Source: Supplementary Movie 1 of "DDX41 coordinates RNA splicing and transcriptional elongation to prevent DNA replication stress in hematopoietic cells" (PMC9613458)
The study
The authors ask what the RNA helicase DDX41, which is mutated in some myeloid malignancies, does in human cells. They lower its level with small interfering RNAs (siRNAs) or block it with inhibitors, and examine RNA processing, DNA replication, the cell cycle and cell division in several cell lines.

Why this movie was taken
It is the control of a set of three live-imaging movies. The cells are U2OS (a human osteosarcoma line) stably expressing histone H2B tagged with GFP, so green fluorescence reports chromatin: nuclei in interphase and chromosomes in mitosis. Here they were transfected with a control siRNA (siControl); the two companion movies use two different siRNAs against DDX41. Single panel, time-lapse fluorescence microscopy, 301 frames about 10 min apart (the supplement equates 20 frames with 200 min), so about 50 h in all. No clock or scale bar is visible in the first and last frames; the time between transfection and the first frame is not known from the text available.

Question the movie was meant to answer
How do control-transfected cells go through mitosis, how long does it take, and what do the chromosomes and the daughter nuclei look like, for comparison with cells given siRNA against DDX41?

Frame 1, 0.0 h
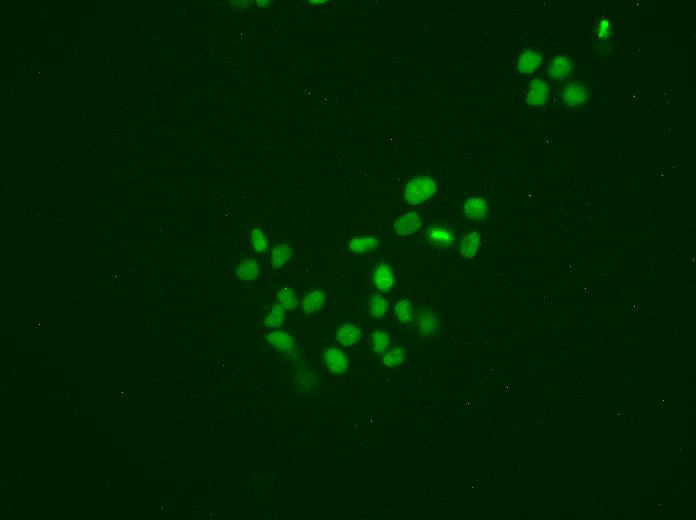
These U2OS cells carry GFP-tagged histone H2B in their nucleosomes, so the signal follows the DNA through the cell cycle. In interphase, chromatin fills the nucleus. At mitosis it condenses, and spindle microtubules attach to the kinetochores and align the chromosomes at the cell's equator. The spindle checkpoint delays anaphase until attachment is complete; sister chromatids then separate and two nuclei re-form. In human cell lines this typically takes about an hour, so 10-min sampling should resolve the main stages. The control siRNA sets the baseline for timing, chromosome alignment and daughter nuclei against which loss of DDX41 can be judged.

The population is sparse and mostly in interphase: of roughly 30 nuclei, nearly all are smooth ovals with diffuse H2B. One cell in the central colony is in metaphase, its chromosomes packed into a straight, intense plate seen edge-on, with no obvious stray chromosomes. Near the upper-right group, another cell has compact, irregular, bright chromatin; it may be mitotic, but a dying cell could look similar. Small neighbouring nuclei are probably recent sisters, though only tracking could show that. A faint tail links one nucleus to a blurred body; being out of focus, it cannot be called a chromatin bridge.

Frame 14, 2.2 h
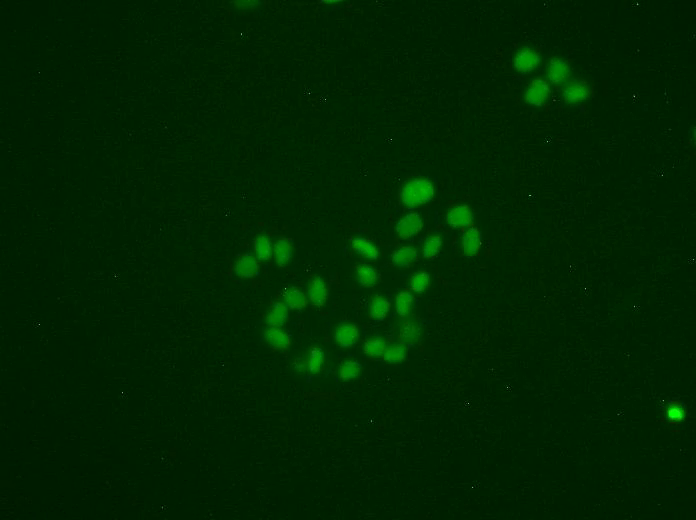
Three cells in the main colony complete chromosome segregation, showing how quickly control cells satisfy the spindle checkpoint. The metaphase cell seen at the start has split its chromatids into two sets by 0.3 h. The nucleus just below it condenses, forms a plate by 0.7 h and has separated by 1.0 h. A third cell, at the colony's lower edge, has no plate at 0.7 h, shows one at 1.0 h and has two compact sets by 1.5 h. Alignment and anaphase thus take tens of minutes; chromatin decondensation is slower, with daughters broadening into smooth ovals over roughly the next hour, probably as nuclear envelopes re-form and import resumes. No lagging chromosomes or bridges are evident at this resolution.

The small faint body beside one third-cell daughter was there before that division, so it is not a micronucleus produced by it. The earlier tail disappeared without a division, arguing against a chromatin bridge. The bright upper-right cell was drifting loose, as was a second compact one, now far from the colony; either could be a detached mitotic or dying cell.

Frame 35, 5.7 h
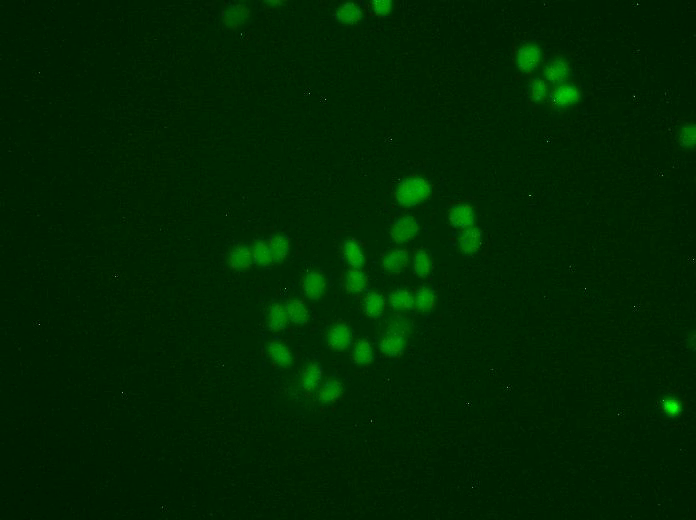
Most of these control cells are in interphase, respreading and crawling. The central colony keeps the same 24 visible nuclei and shows no mitosis, as expected when mitosis takes only a small part of a cycle lasting about a day. The earlier daughters keep smooth nuclei, and the lower-edge pair draws closer together, probably as the sisters flatten and migrate.

One cell in the upper-right group does enter mitosis. Its chromatin, still interphase-like at 4.0 h, is condensed and elongated by 4.5 h and forms a bright plate at a different angle by 5.0 h, probably because the spindle rotated. By 5.7 h a small nucleus lies where the plate was and the neighbour looks larger and brighter. Anaphase has probably occurred, with the second daughter overlapping that neighbour, but the sampling misses separation itself.

The loose bright cell stays compact throughout, far longer than the completed mitoses here, favouring a dying cell over normal mitosis; prolonged arrest remains possible.

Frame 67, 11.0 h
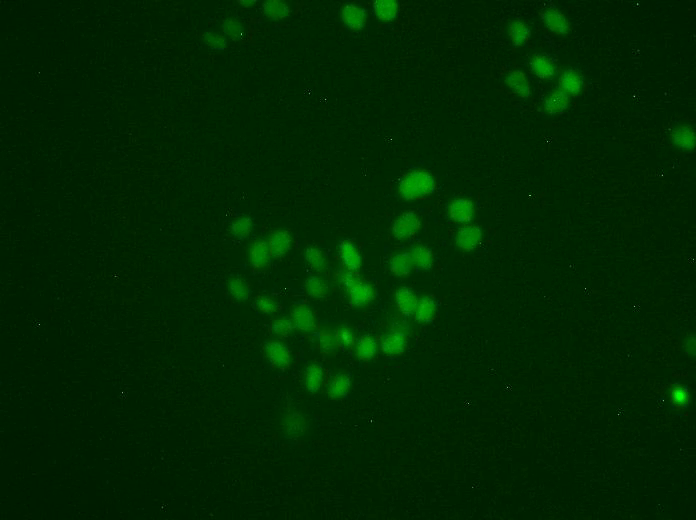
Control cells now enter mitosis more often, and every division that can be followed ends in two separate daughters. The central colony goes from 24 to 28 nuclei. One cell forms a plate by 6.5 h and has two daughters by 6.8 h; the left-edge cell condenses at 8.8 h and its daughters are apart by 9.5 h; a third goes from plate at 10.2 h to pair at 10.5 h. A fourth still looks interphase-like at 10.2 h, has a plate at 10.5 h and two chromatin masses by 11.0 h, so its spindle satisfied the checkpoint within about 50 min. Its daughters' unequal brightness more likely reflects focus than unequal segregation. Two cells outside the colony also divide.

The 6.8-h daughters are small and dim, as expected when H2B is shared between two sets, and then enlarge. No bridges are evident. The overlapped daughter in the upper-right group emerges as a separate nucleus at 7.3–7.5 h, supporting the earlier inference. From about 9–10 h a small, faint chromatin body separates from its edge and stays beside it, probably a micronucleus left by that division or budded in interphase. The loose cell remains condensed, further weakening a normal mitosis.

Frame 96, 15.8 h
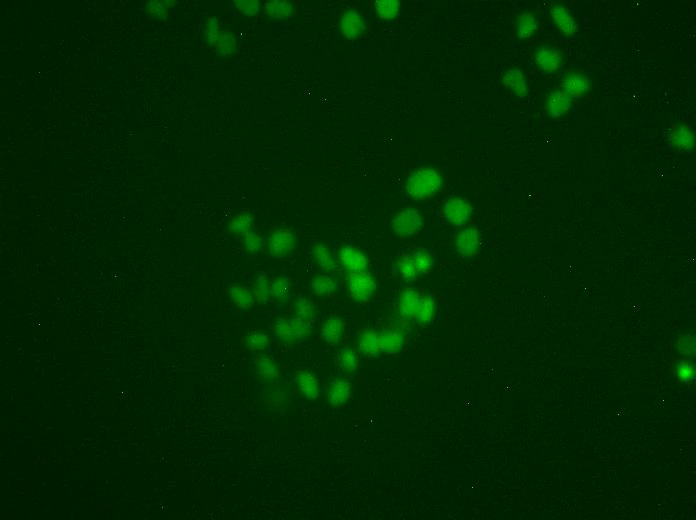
Three more control cells in the main colony divide normally, each ending with two separate nuclei, while a neighbouring pair behaves differently. A cell at the upper left is condensed by 11.3 h and has two daughters by about 12.3 h. One at the lower left is interphase-like at 13.3 h but has two chromatin masses by 14.2 h; its neighbour forms a probable plate at 14.0–14.2 h and has separated by 14.7 h. Four earlier and three new divisions should give 31 nuclei; 29 can be resolved, the rest being overlapped or out of focus. No bridge is evident.

On the colony's right side, two touching interphase nuclei blur into one rounded outline at 13.7 h and are compact, bright and lobed by 14.0 h, staying so at 15.8 h. They are the two daughters of the first anaphase, at 0.3 h, which have remained neighbours since. About 13.5 h is short for a whole new cycle, so chromatin collapse in dying cells is more likely than a stalled mitosis. Their change within the same 10 min fits synchronous sister cells or a binucleate cell whose cytokinesis failed; H2B cannot separate these.

The unequal pair from 11.0 h now has similar brightness, supporting the focus explanation. The loose cell remains condensed.

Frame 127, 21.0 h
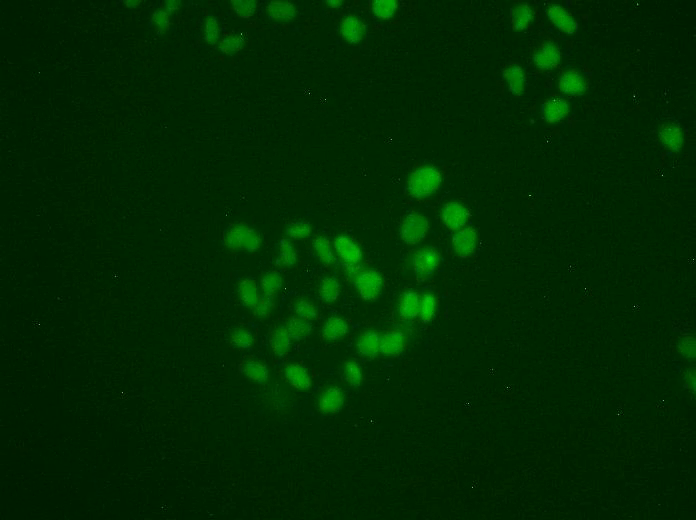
Most of these control cells spend this interval in interphase, and only one division can be followed clearly. A cell at the colony's upper left is interphase-like at 15.8 h, has condensed, bright chromatin at 16.5 h and two separate daughters by 17.2 h. It therefore passed from interphase to segregation within about 80 min, and its daughters then broaden and dim as chromatin decondenses, with no bridge evident. The pair just to its left only draws together until the nuclei look like one bilobed body, more likely contact or overlap than fusion.

The odd pair on the colony's right side never segregates. Its bright lobes persist and merge toward one dense spot beside dimmer chromatin by 20.2 h, which argues against anaphase and favours chromatin collapse in dying sister cells, although abnormal mitotic exit remains possible.

The loose bright cell moves up beside another nucleus at 15.8 h and is far dimmer and broader in the next frame. A 10-min change is much faster than the decondensation seen after divisions here, and the cell partly sharpens again at 18.7 h before drifting toward the field edge, so a change of focus explains it better than exit from a long mitosis.

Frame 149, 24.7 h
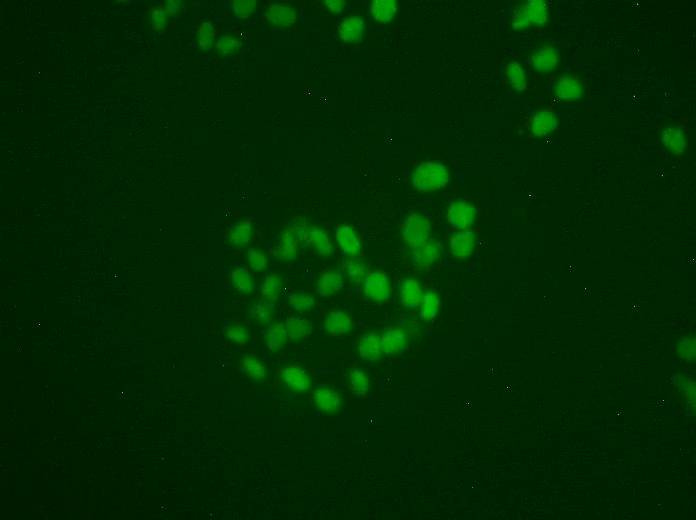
No normal division can be followed to two daughters in this interval; most of these control cells remain in interphase, with smooth, diffuse H2B while they slide past one another. The bilobed body at the colony's upper left resolves into two distinct nuclei by 22.8 h, confirming contact or overlap rather than fusion.

One cell on the colony's upper edge probably dies. It is a daughter of the 17.2-h division, so it is under six hours old and should be in G1. Its oval nucleus shrinks to a compact bright spot by 22.8–23.2 h and then fades into a dim, mottled patch by 24.7 h, without a plate or paired daughters. That age makes an attempted mitosis very unlikely and favours chromatin collapse followed by breakdown. Its sister keeps an ordinary nucleus. At the colony's left side, another small nucleus also turns blurred and mottled from about 22.5 h; it may be degrading or may lie out of focus under its neighbours.

The odd right-side pair loses its dense spot by about 24.0 h and is left with dim, uneven chromatin against a neighbour. Breakdown after death fits the two earlier phases, compact and then mottled, though a misshapen decondensed nucleus is not excluded. This control therefore contains its own background of abnormal and dying nuclei, which the DDX41 knockdowns must exceed.

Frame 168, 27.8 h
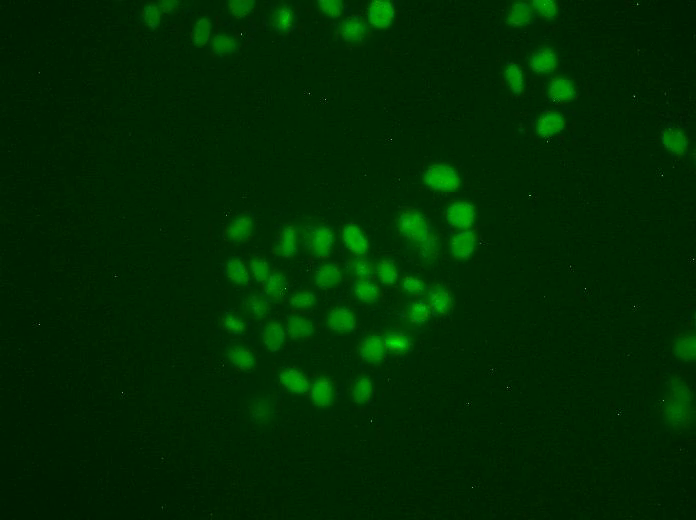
These control cells return to mitosis in a cluster, as expected if cells that divided in the first hours are completing another cycle. In the colony's right half, one large nucleus has a plate by 26.0 h and two compact chromatin sets by 26.5 h, which broaden into smooth ovals by 27.8 h. Two adjacent nuclei just to its right both begin to condense at about 26.7 h. They are not sisters: the outer one is a daughter of the 1.0-h anaphase, so it reaches its next condensation after about 26 h, one cycle, while the inner one was already its neighbour then. The inner cell forms a plate by 26.8 h and segregates by 27.5 h; the outer one holds uneven, bright chromatin and shows no clear plate by 27.8 h. The cell below goes from interphase-like to a plate by 27.5–27.8 h, and a top-edge cell also condenses. No bridge is evident.

A second top-edge nucleus behaves differently. It becomes round and bright between 27.0 and 27.3 h and then ragged, with a dim halo and no plate, probably chromatin breakdown in a dying cell.

The upper-edge mottled patch has faded to haze, as degradation predicts. The odd right-side chromatin stays dim beneath its neighbour.

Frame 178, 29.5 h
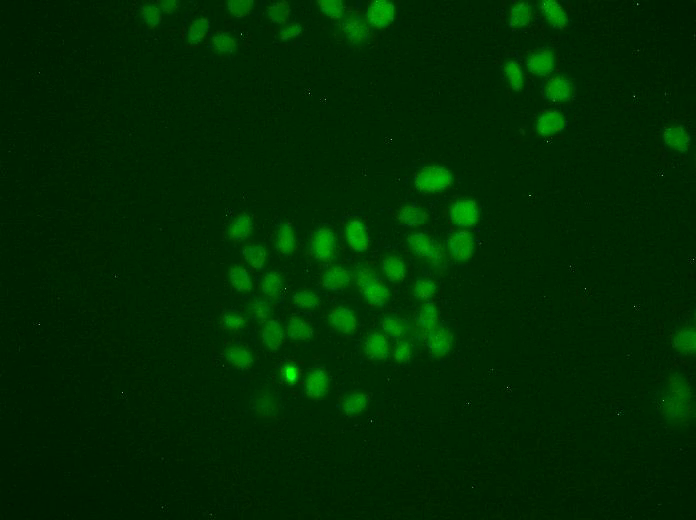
The mitotic cluster runs through quickly: three control cells each reach two separate chromatin sets. The lower-right cell that had a plate at 27.8 h has segregated by 28.2 h. In the colony's upper-right part, a cell still broad at 27.8 h has a bright plate at 28.0–28.3 h and two sets by 28.5 h, so its checkpoint was satisfied within about 40 min. Its daughters dim and broaden by 29.5 h as chromatin decondenses. The condensed top-edge cell also gives two small nuclei by 28.5 h, while the ragged nucleus beside it only loosens and fades. No bridge is evident.

A lower-edge cell, one of the daughters of the division at 1.5 h, collapses from an ordinary oval at 28.5 h to compact, intense chromatin at 28.8 h and keeps that form to 29.5 h. At about 27 h old it could be due for mitosis, but its mass is shorter and rounder than the edge-on plates seen here, about 16 against 20–23 pixels long. A chromatin collapse in a dying cell therefore fits at least as well as a plate awaiting anaphase.

The uneven chromatin on the right forms no clear plate or second daughter; it becomes a broad, dim, mottled nucleus, as abnormal exit from mitosis or degradation could produce. The odd dim chromatin persists beside its dividing neighbour, showing that it is separate from that cell.

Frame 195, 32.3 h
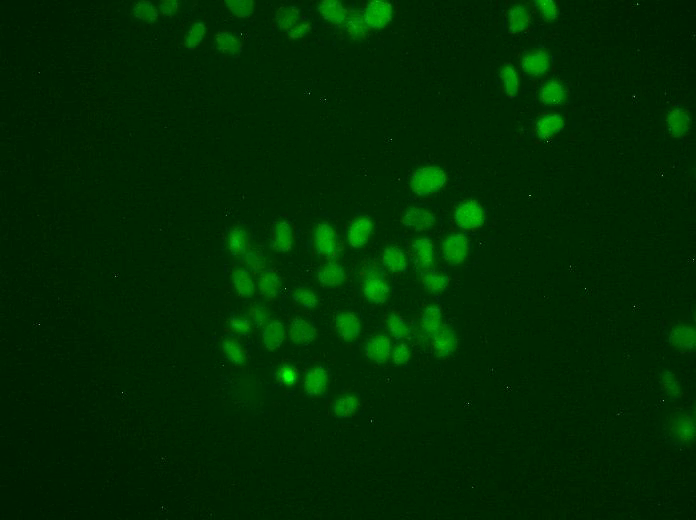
These control cells settle back into interphase after the mitotic cluster. No division can be followed to two daughters, and the recent daughters remain separate, with smooth, diffuse H2B.

The lower-edge cell is the exception. Its chromatin stays compact and intense through 32.3 h, more than three hours after it condensed, whereas the divisions that could be timed here usually reached segregation within about an hour. The mass keeps almost the same size and shape throughout, with no turning or splitting of a plate, which favours collapsed chromatin in a dying cell. A prolonged checkpoint arrest is not excluded, and H2B alone cannot tell the two apart.

At the far right, a blurred mass resolves by 30.5 h into a dim nucleus and a separate out-of-focus body that drifts away. With no plate seen beforehand, these are probably two overlapping cells moving apart rather than new daughters.

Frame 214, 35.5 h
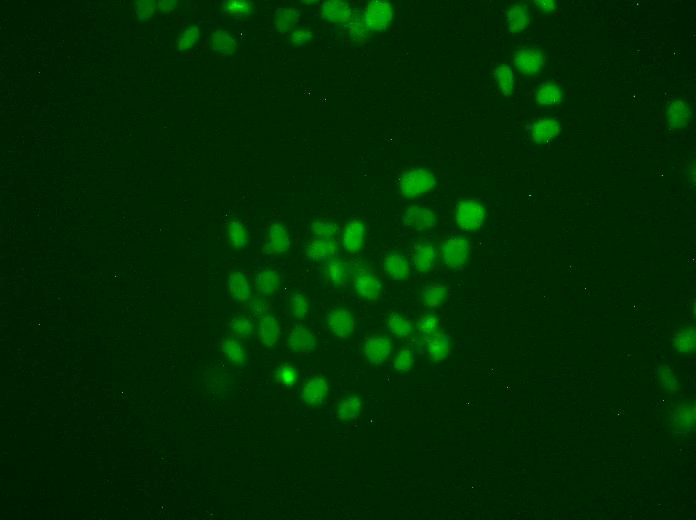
The control cells begin another round of mitoses. In the upper colony, one nucleus condenses into an elongated bright mass by 33.3 h and has two unequally bright chromatin sets by 34.0 h. Its daughters are distinct and broadening by 35.5 h, with no bridge evident, so the checkpoint was probably satisfied within about an hour. The nucleus just below it is still interphase-like at 34.5 h but holds a narrow, bright mass at 35.0–35.5 h, probably a plate. At the top edge, another cell brightens between 35.3 and 35.5 h, probably entering mitosis.

In the crowded right-side group, one small nucleus becomes compact and bright by 35.2 h. It is a daughter of the 27.5-h division and so less than eight hours old, too young for another mitosis; it is probably the start of chromatin collapse in a dying G1 cell.

The lower-edge cell remains condensed almost seven hours after it began, strengthening the case for death over normal mitosis, although prolonged arrest is not excluded. A lobed nucleus near the upper left arises as a dim neighbour slides against it, so it probably represents overlap, not a misshapen daughter.

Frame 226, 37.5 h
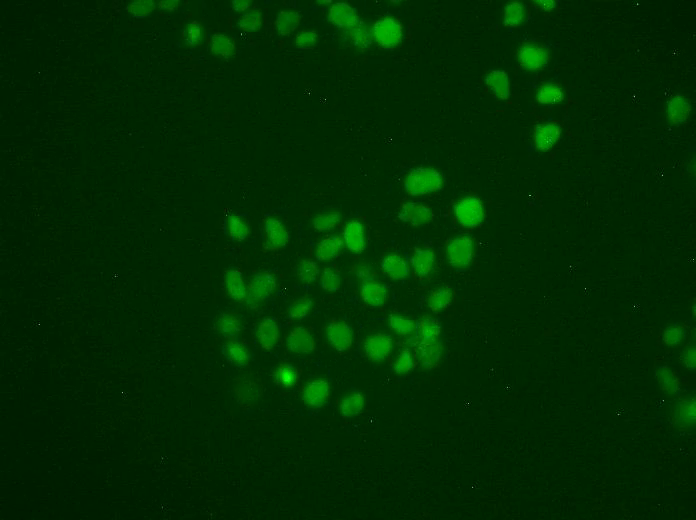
Three of the mitoses under way finish with paired daughter nuclei, so these control cells still align and segregate their chromosomes promptly. The narrow mass noted in the upper colony was indeed a plate: it has split into two compact sets by 35.8 h, and these dim and broaden into small ovals as chromatin decondenses. The condensing top-edge cell resolves into two nuclei over the interval, one partly cut off by the field edge. At the far right, a nucleus still broad at 35.5 h forms a plate by 35.7–35.8 h and two sets by 36.0–36.2 h, so its checkpoint was satisfied within about 40 min. No bridge is evident. A cell in the upper-left group has bright, compact chromatin by 37.5 h, perhaps entering mitosis.

In the crowded right-side group, the compact chromatin of the daughter born at 27.5 h stays bright and rounded for about two hours, with no plate or segregation, then starts to break into a mottled patch at 37.5 h. Collapse followed by breakdown fits a dying G1 cell. The mottled nucleus below it, from the uneven condensation at 27 h, is now broad and dim, its fate unresolved. The lower-edge cell stays condensed after nearly nine hours, again favouring death over normal mitosis.

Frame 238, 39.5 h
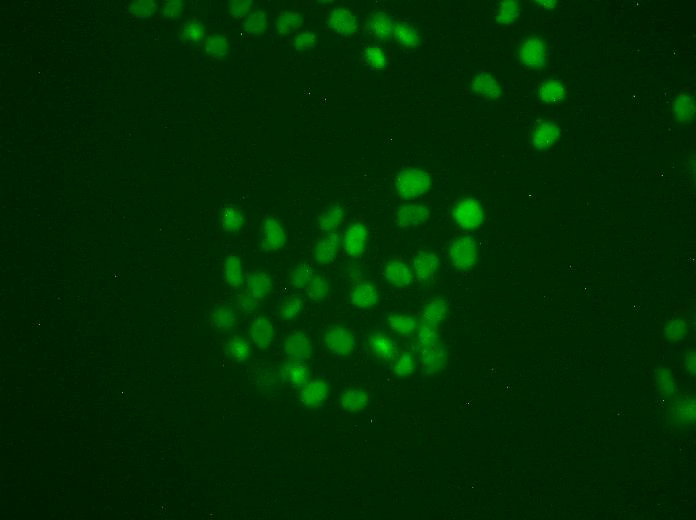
One control cell completes a clear mitosis in the top group. Its large, round nucleus condenses into a lobed figure at 38.3 h and an intense plate by 38.5–38.8 h. By 39.0–39.2 h two parallel bars lie well apart with no visible bridge, so the checkpoint was satisfied and cohesin cleaved within about an hour of condensation. By 39.5 h both sets are already broader and dimmer as chromatin decondenses.

Several other cells condense without dividing. The bright upper-left cell peaks at 37.8 h, then keeps a small bright core in a patchy halo, which argues against a normal division and favours chromatin collapse. A nucleus at the colony's lower left, one of the 14.2-h daughters, rounds up from about 37.7 h around a bright core, with no plate. The collapsed daughter in the crowded right-side group disperses into mottled chromatin.

The lower-edge cell's dense chromatin dims from 38.5 h and a patchy halo surrounds it, without daughters. A dim neighbouring nucleus moves against it in the same frames, so overlap or focus may account for part of the halo; slippage from a long arrest is another possibility.

Beside the crowded right-side group, another nucleus condenses from 38.7 h into an elongated bright core. It may be entering mitosis, but early chromatin collapse could look similar.

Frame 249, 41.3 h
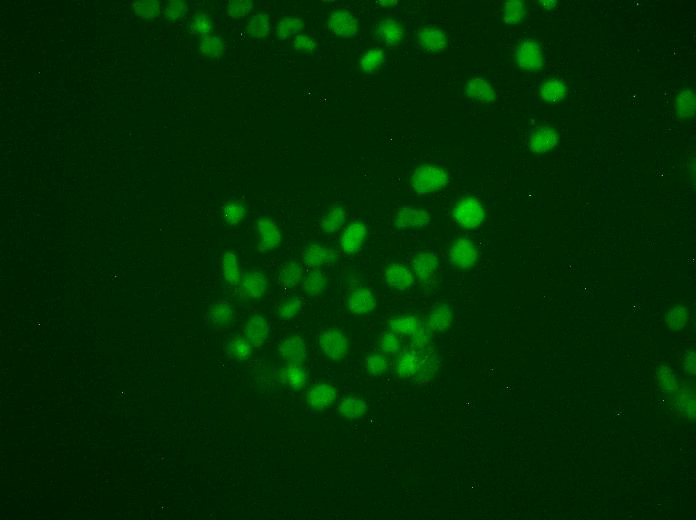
The condensing cell beside the crowded right-side group proves to have been in a normal mitosis. Its elongated bright chromatin persists and turns by 39.8 h, probably as a plate on a rotating spindle, and by 40.0 h two small separate nuclei have replaced it. Roughly 80 min therefore pass from first visible condensation to segregation, somewhat longer than several earlier divisions but not a stall, and this rules out the early chromatin collapse I considered at 39.5 h. The daughters stay apart and round up as their chromatin decondenses, with no bridge evident.

The top-group daughters broaden into smooth ovals and move further apart, as expected when sisters respread and migrate in early G1.

In the crowded right-side group, the broad, dim nucleus left by the uneven condensation at 27 h persists, and a small triangular nucleus, a daughter of the 28.2-h division, slides onto it from about 40 h, so the brightness there is two nuclei overlapping. The upper-left and lower-left cells keep bright cores without daughters, as collapsed chromatin would. The lower-edge cell keeps its core beside a dim neighbour, so death and slippage remain unresolved.

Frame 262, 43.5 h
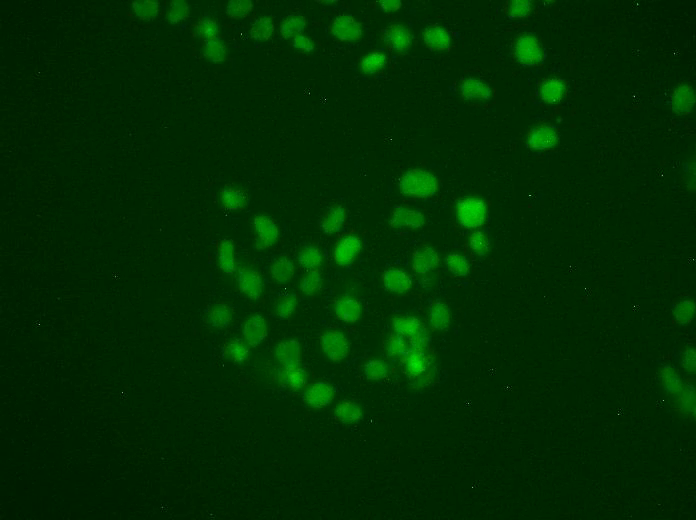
A control cell at the colony's right edge completes mitosis quickly and symmetrically. Its large nucleus, probably in G2 with replicated DNA, is still smooth at 41.3 h; its total H2B-GFP has risen by about 60% since the movie began, with no division until now. The chromatin is clumped and irregular by 41.7 h, as in prophase or prometaphase, and aligned in an intense plate by 41.8–42.0 h. By 42.2–42.3 h two parallel, similarly bright bars have separated, so the checkpoint was satisfied and cohesin cleaved within about 20 min of that plate. The whole passage from interphase to segregation takes no more than about an hour. Decondensation is slower: the sets dim by 42.8 h and broaden into small ovals by 43.5 h, with no bridge or lagging chromosome evident.

The very bright nucleus beside this cell stays in interphase; its intensity probably reflects high H2B-GFP expression or DNA content. In the crowded right-side group, a compact bright region grows where the small triangular nucleus now lies over the broad dim one, so overlap explains it and no condensation need be invoked.

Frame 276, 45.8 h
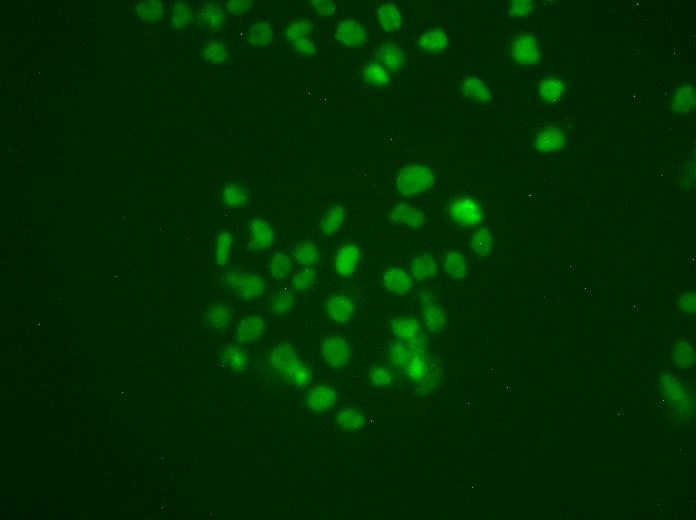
Most of these control cells spend this interval in interphase, and none can be followed to two daughters, but one appears to enter mitosis at the end. The very bright nucleus at the colony's right edge stays smooth and becomes rounder up to 45.5 h. By 45.8 h its chromatin is irregular, with intense patches in a dimmer surround, so condensation probably began within about 20 min. Prophase or prometaphase is likely, with chromosomes not yet aligned; early chromatin collapse cannot be excluded without later frames. This nucleus has been in view since the start and has not divided; its total H2B-GFP has about doubled in that time, as replication to G2 would predict, although rising expression could add to it.

Its neighbours, the daughters from the 42.3 h anaphase, enlarge into smooth, separate ovals, as expected for decondensed G1 chromatin, with no bridge or micronucleus evident. In the crowded right-side group, the bright region persists where two nuclei overlap and forms neither plate nor daughters.

